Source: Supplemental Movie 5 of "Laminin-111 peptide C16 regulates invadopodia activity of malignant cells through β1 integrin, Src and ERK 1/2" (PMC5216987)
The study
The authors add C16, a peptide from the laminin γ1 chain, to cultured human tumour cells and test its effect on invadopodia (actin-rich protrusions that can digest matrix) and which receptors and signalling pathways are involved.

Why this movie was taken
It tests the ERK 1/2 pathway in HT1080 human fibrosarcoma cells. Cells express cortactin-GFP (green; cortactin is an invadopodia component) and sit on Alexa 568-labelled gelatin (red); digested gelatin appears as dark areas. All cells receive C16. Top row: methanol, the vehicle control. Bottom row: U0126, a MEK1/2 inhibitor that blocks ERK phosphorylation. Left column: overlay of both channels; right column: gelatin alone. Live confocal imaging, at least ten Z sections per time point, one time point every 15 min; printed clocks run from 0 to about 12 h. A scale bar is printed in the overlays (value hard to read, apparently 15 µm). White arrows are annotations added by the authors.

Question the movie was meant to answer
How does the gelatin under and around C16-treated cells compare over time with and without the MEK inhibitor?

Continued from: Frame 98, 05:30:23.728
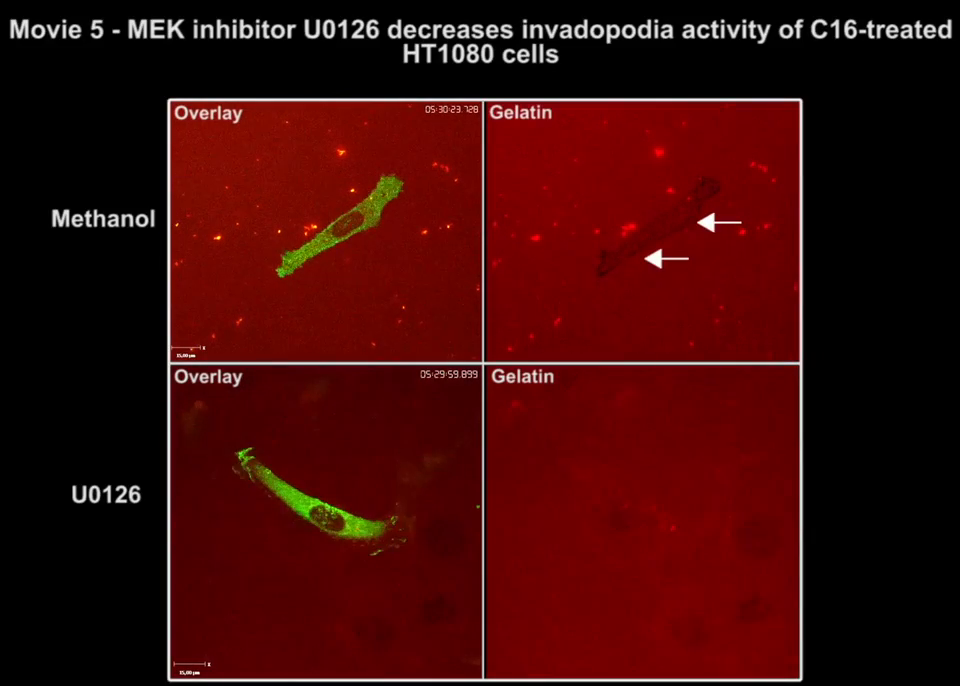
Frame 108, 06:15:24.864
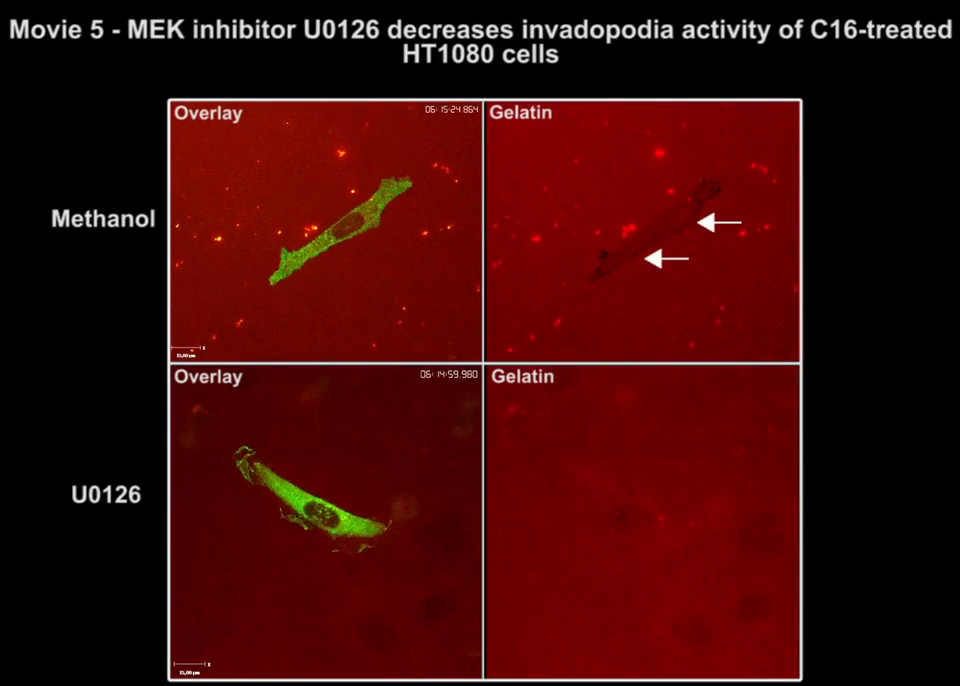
The vehicle cell is stretching at both ends, which gives a better test of shading. Its tips extend by roughly 5 µm beyond where they were, while the darkest gelatin patches stay near their former positions instead of moving out with them. This favours slow, local digestion behind the new tips over simple shading, although the cell still covers most of the band.

The MEK-inhibited cell keeps moving protrusion around. One pole opens a boxy frill by 5 h 45 min, narrows it by 6 h, then forms a hooked fold, while the opposite pole keeps a thin ruffled rim beside a rounded neighbour. A loop beside the nucleus comes and goes, and by 6 h 15 min a cortactin-rich ruffle emerges on the convex flank. Arp2/3-driven assembly therefore probably remains active under U0126.

The soft dim spot lies near this flank but predates the ruffle, so the ruffle did not create it. No distinct new holes appear. The distant patches keep their contrast although the field dims, so gelatin loss would still be visible here.

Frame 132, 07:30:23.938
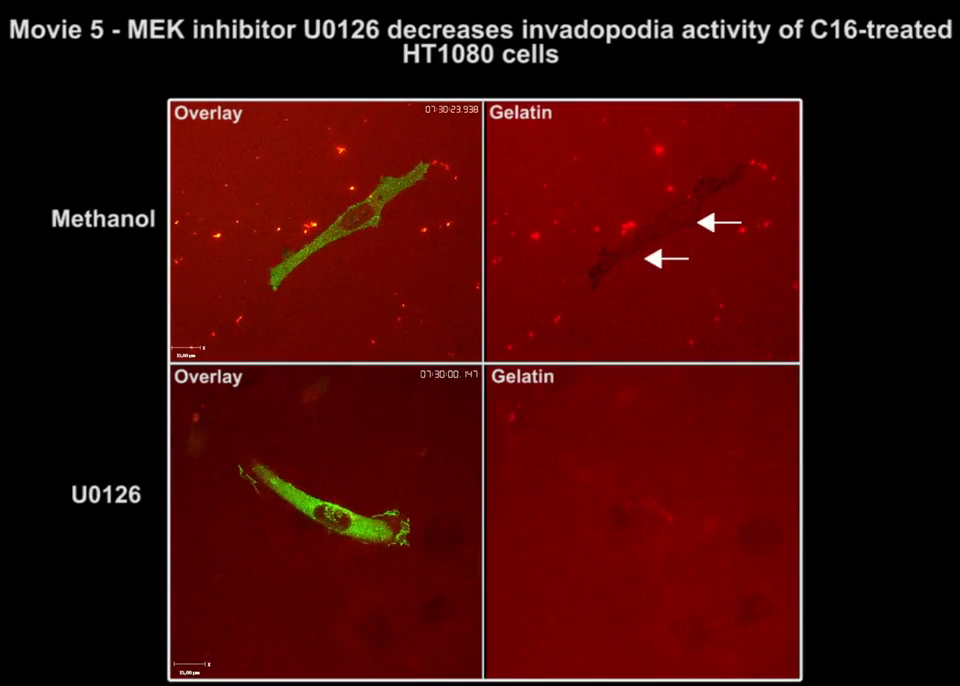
The vehicle cell has begun to travel, making its gelatin easier to read. One end advances by roughly 10 µm and its nucleus follows, while the opposite end stays anchored, so protrusion and contraction are probably moving the body forward before the rear releases. The dark patch at the former front stays behind the new tip, and gelatin ahead of it that was intact until the cell arrived now darkens in spots, so part of the loss is new. Near the anchored end, a side lobe withdraws in the last 15 min, and the gelatin it covered remains dark. This supports real digestion over shading.

The MEK-inhibited cell shifts protrusion toward one pole. Its perinuclear loop goes by 6 h 30 min, and the flank ruffle gives way to a cortactin-rich fan by 7 h, while the opposite pole's curl shrinks to fragments. The nucleus moves several micrometres toward the fan. The soft dim spot stays put and now lies mostly outside the cell, so it is not nuclear shading but an old mark, perhaps slightly deepened by weak digestion. No distinct holes appear beneath the fan or in vacated gelatin.

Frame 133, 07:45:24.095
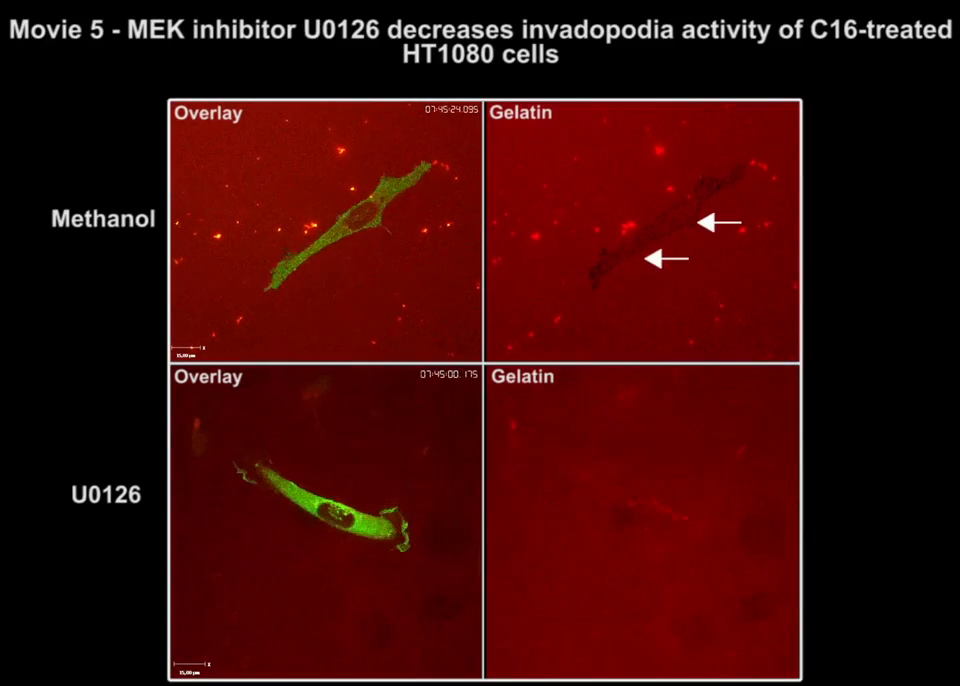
The MEK-inhibited cell is consolidating its leading fan while its nucleus creeps a micrometre or two toward it. In 15 min the fan's jagged cortactin fragments join into a more continuous, curled rim around a cortactin-poor zone, probably Arp2/3-driven ruffling at the edge of a thin lamella. At the opposite pole, the cortactin-rich curl sits slightly farther out, so that end has not clearly let go.

Bright gelatin-channel specks beside the nucleus now form a clearer row and shift toward the fan, while the soft dim spot barely moves. The specks therefore seem carried by the cell, perhaps as internalised gelatin, though GFP bleed-through is possible; the dim spot behaves more like a mark in the matrix. No sharp holes appear beneath the fan.

The vehicle cell's anchored end pushes outward by a few micrometres, so it is not simply a rear about to release. Gelatin vacated by its side lobe stays dark, again supporting digestion.

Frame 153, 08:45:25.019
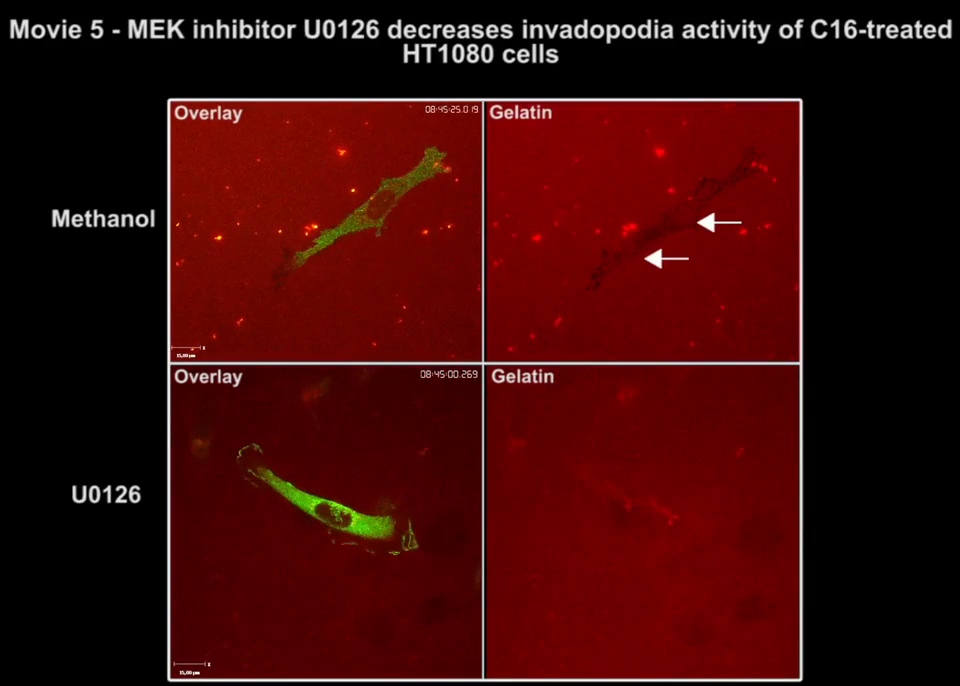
The vehicle cell finally releases its rear, giving the clearest test so far of what it did to the gelatin. That end stays attached and thins into a fine tail by 8 h 30 min, then within 15 min shortens by roughly 16 µm into a blunt, ragged end, while the front advances several micrometres. Tension probably built up until the rear adhesions gave way. The uncovered gelatin remains dark, as a cluster of small spots, so shading cannot explain this patch. Part of it lies beyond where the cell reached at time zero and kept its full signal until the rear extended over it near 6 h, so matrix was digested there during the movie.

The MEK-inhibited cell loses the fan I described as consolidating. It breaks up by 8 h 15 min, and by 8 h 45 min a small folded ruffle and a row of cortactin patches rim that end and the convex flank, while the opposite pole opens an arched lamella. Arp2/3-driven protrusion is probably being redistributed again. The soft dim spot persists, now almost wholly outside the cell, but no sharp new holes appear.

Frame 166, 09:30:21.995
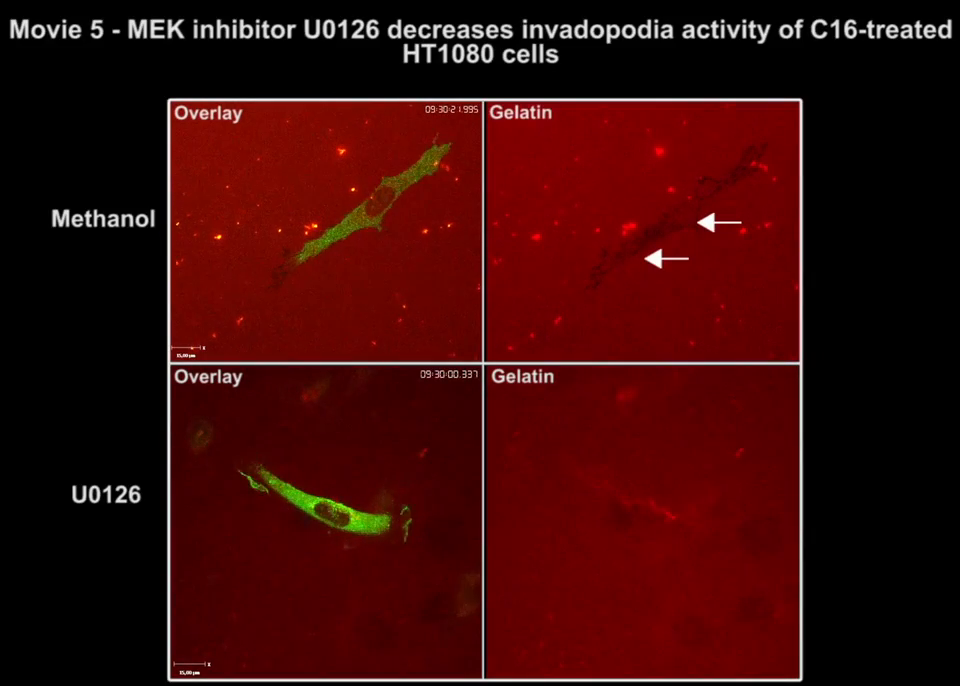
The vehicle cell has left its old rear site, and the gelatin there stays dark 45 min after the tail let go. Loss that outlasts the cell's contact is what digestion predicts, so this strengthens my reading against shading. The retracted end stays blunt and near the same place while the front spreads a few micrometres and sprouts fine spikes, so the cell is re-extending more than travelling. Gelatin beneath that front is darkening further, with spots that have lost about a quarter of their signal. The cell still covers it, but uncovering the rear restored only a few per cent of brightness, so most of the loss at the front is probably new digestion.

The MEK-inhibited cell rebuilds both ends with its nucleus almost still. Its arched lamella shrinks to a compact curl by 9 h, is nearly gone by 9 h 15 min, then returns as a narrow fold by 9 h 30 min. The flank patches vanish within 15 min, and the opposite rim breaks up and re-forms, probably through Arp2/3-driven ruffling. None leaves a hole; only the old soft dim spot persists. Protrusion without sharp digestion therefore continues under U0126.

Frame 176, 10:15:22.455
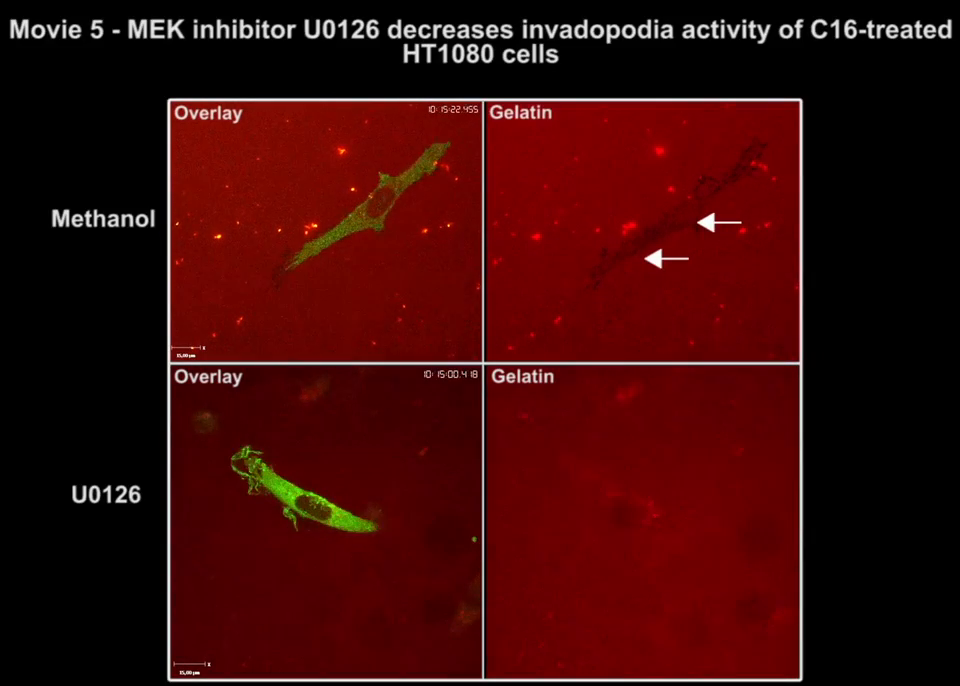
The MEK-inhibited cell now commits to one pole and hauls its body that way. The opposite pole's detached rim shrinks to patches by 9 h 45 min and is gone by 10 h, leaving a smooth taper that retracts several micrometres. Meanwhile the other pole grows its narrow fold into a large looped frill, a ruffle emerges on the convex flank by 10 h 15 min, and the nucleus follows by roughly 8-10 µm. Arp2/3-driven protrusion has probably concentrated there while contraction pulls in the rear. This is movement under U0126, yet the vacated gelatin shows no new hole.

The bright specks shift with the cell, supporting cellular cargo. Similar specks now mark a neighbour with very little GFP, so bleed-through is not the whole explanation. The soft dim spot stays nearly fixed and keeps the same contrast as the nucleus moves over it.

The vehicle cell keeps its front in place, where the gelatin beneath darkens a little more, and re-extends its blunt end about 4 µm over gelatin that was already dark. The cell is therefore revisiting its own digested track, and new loss at that end cannot be separated from old.

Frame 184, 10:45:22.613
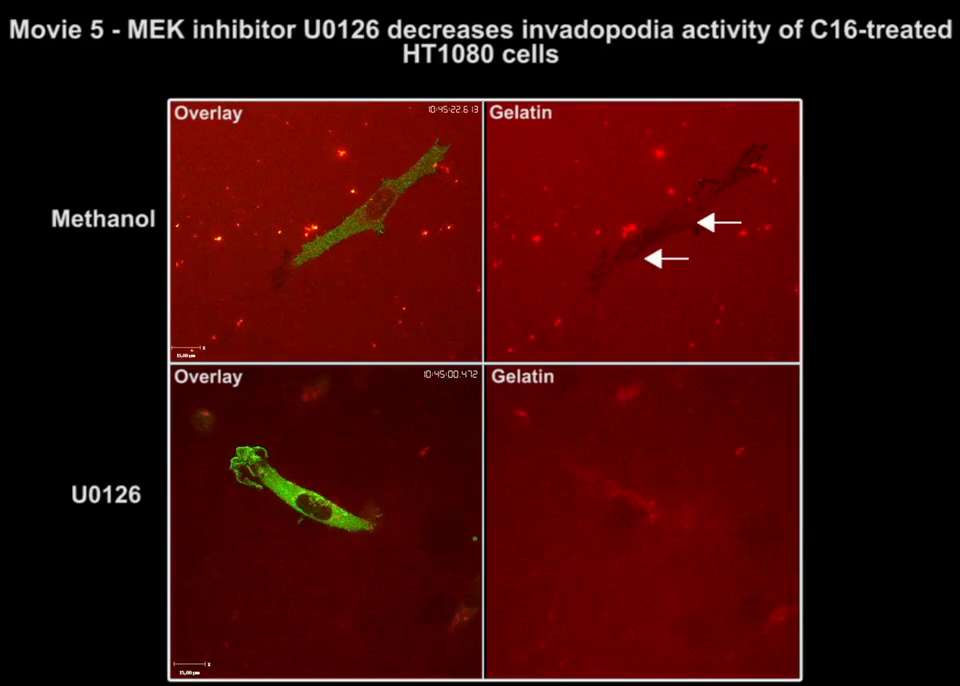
The MEK-inhibited cell stops hauling itself forward and goes back to remodelling its leading pole in place. By 10 h 30 min the looped frill has collapsed into a tight cortactin-rich clump and the flank ruffle has shrunk to a remnant; by 10 h 45 min the pole reopens into a broad, curled rim. The nucleus barely moves, so protrusion, probably Arp2/3-driven, is not being converted into travel. A faint fringe beside the tapered rear could be retraction fibres or the edge of a weakly labelled neighbour.

No sharp holes appear, but this gelatin is now slightly harder to read: the distant dim patches fade a little while specks and the cell's outline sharpen. Digested gelatin does not recover, so focus has probably risen toward the cell, and weak loss could be missed.

The vehicle cell pulls its re-extended end back by roughly 3 µm, again exposing gelatin that stays dark, while its front grows spikes. The track looks crisper but not clearly larger, so this confirms earlier digestion rather than showing new loss.

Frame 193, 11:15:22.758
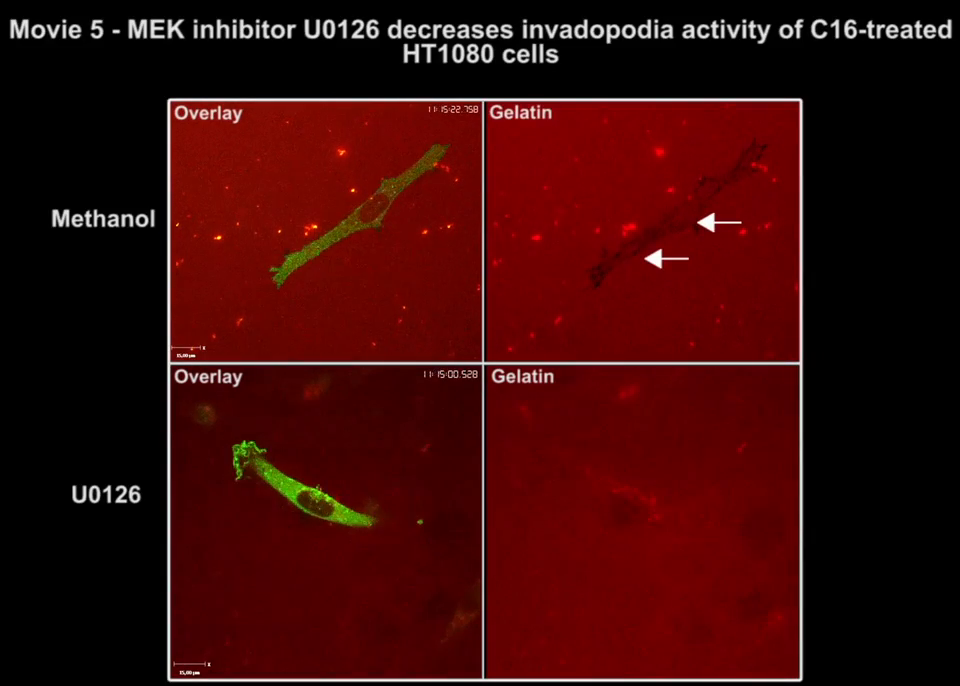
The vehicle cell pushes its retracted end back along its own digested track, by roughly 12 µm within 15 min, then holds there with a ragged tip while the front stays put and loses some spikes. It is reusing matrix it has already cleared, probably on remaining adhesive sites. The gelatin stayed dark while exposed, as digestion predicts, but darkens by about 5% once covered again, so some of the contrast under the cell is probably shading and fresh digestion at this end cannot be read from it.

The MEK-inhibited cell still remodels without travelling: its curled rim collapses into a folded clump by 11 h and becomes a narrow hooked frill by 11 h 15 min, probably through Arp2/3-driven ruffling, while the nucleus barely moves. At 11 h the specks blur and the distant dim patches return, supporting the focus explanation. Even in that clearer view of the gelatin, only the soft dim spot, still under the nucleus, lies beneath the cell, with no sharp holes below the active pole.

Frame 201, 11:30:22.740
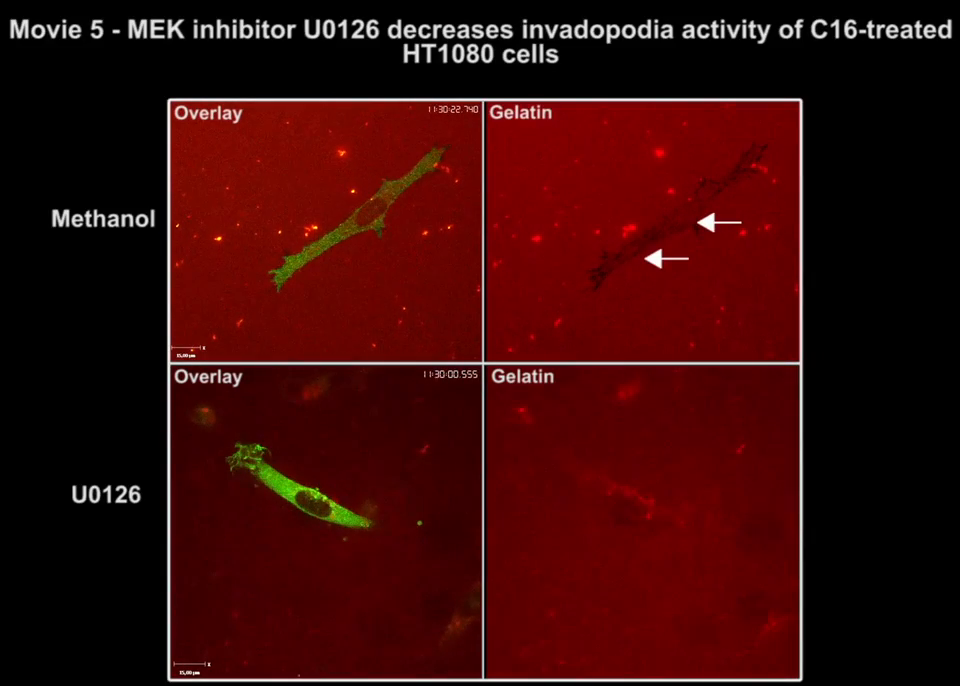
The MEK-inhibited cell reopens its leading pole without moving its body along. Within 15 min the narrow hooked frill unfolds into a broader fan of fine, branching cortactin-rich folds reaching roughly 3-4 µm farther out, while the nucleus and tapered rear shift by only about a micrometre. Arp2/3-driven ruffling is probably still cycling between collapse and spreading, with too little new adhesion or traction to pull the cell forward.

No sharp holes appear beneath the fan. The soft dim spot under the nucleus keeps nearly the same contrast while the bright specks beside it sharpen, again suggesting focus closer to the cell. Those specks lie beside the nucleus near cortactin-GFP puncta, but the low-GFP neighbours carry specks too, which favours vesicular cargo or autofluorescence over bleed-through alone.

The vehicle cell begins to pull its front in. The tip withdraws by roughly 2-3 µm, and the gelatin it uncovers stays dark, so digestion at the advanced front is now seen without the cell on top. The other end holds its place with slightly more pronounced spikes, and the track as a whole does not grow measurably.

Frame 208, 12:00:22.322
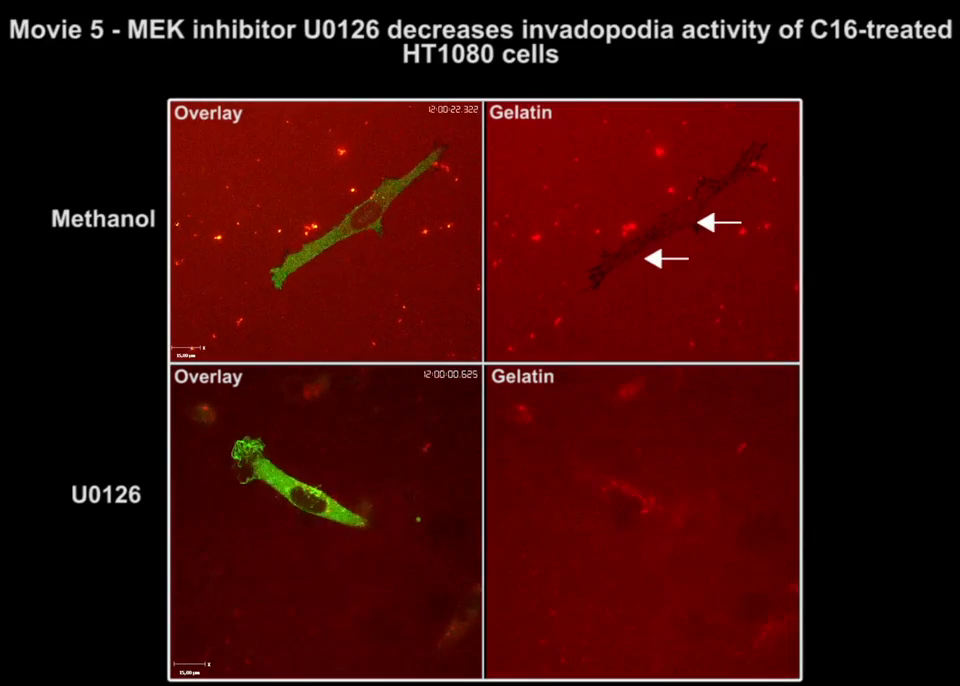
The MEK-inhibited cell folds its leading fan back up and creeps slightly forward. By 11 h 45 min the fan narrows to a clump with a trailing strand. By 12 h it is a tangled, cortactin-rich curl beside a cortactin-poor zone with a small side loop, probably another round of Arp2/3-driven ruffling. The nucleus and tapered rear follow by about 3 µm, so some traction is now reaching the body. Cortactin dots over the nucleus become clearer, near the gelatin-channel specks, which fits vesicles above the matrix better than invadopodia. The soft dim spot persists at 11 h 45 min, when the gelatin is in better focus, but no sharp holes appear.

The vehicle cell narrows its front arm and withdraws the tip a little more. The uncovered gelatin stays about 14% darker than before the cell first reached it, proof of loss during the movie. The track no longer grows clearly.

Over 12 h, the vehicle cell leaves gelatin visibly digested, while the U0126 cell keeps ruffling without sharp holes. This fits ERK signalling supporting degradation more than protrusion, but one cell per condition and early vehicle patches limit that conclusion.

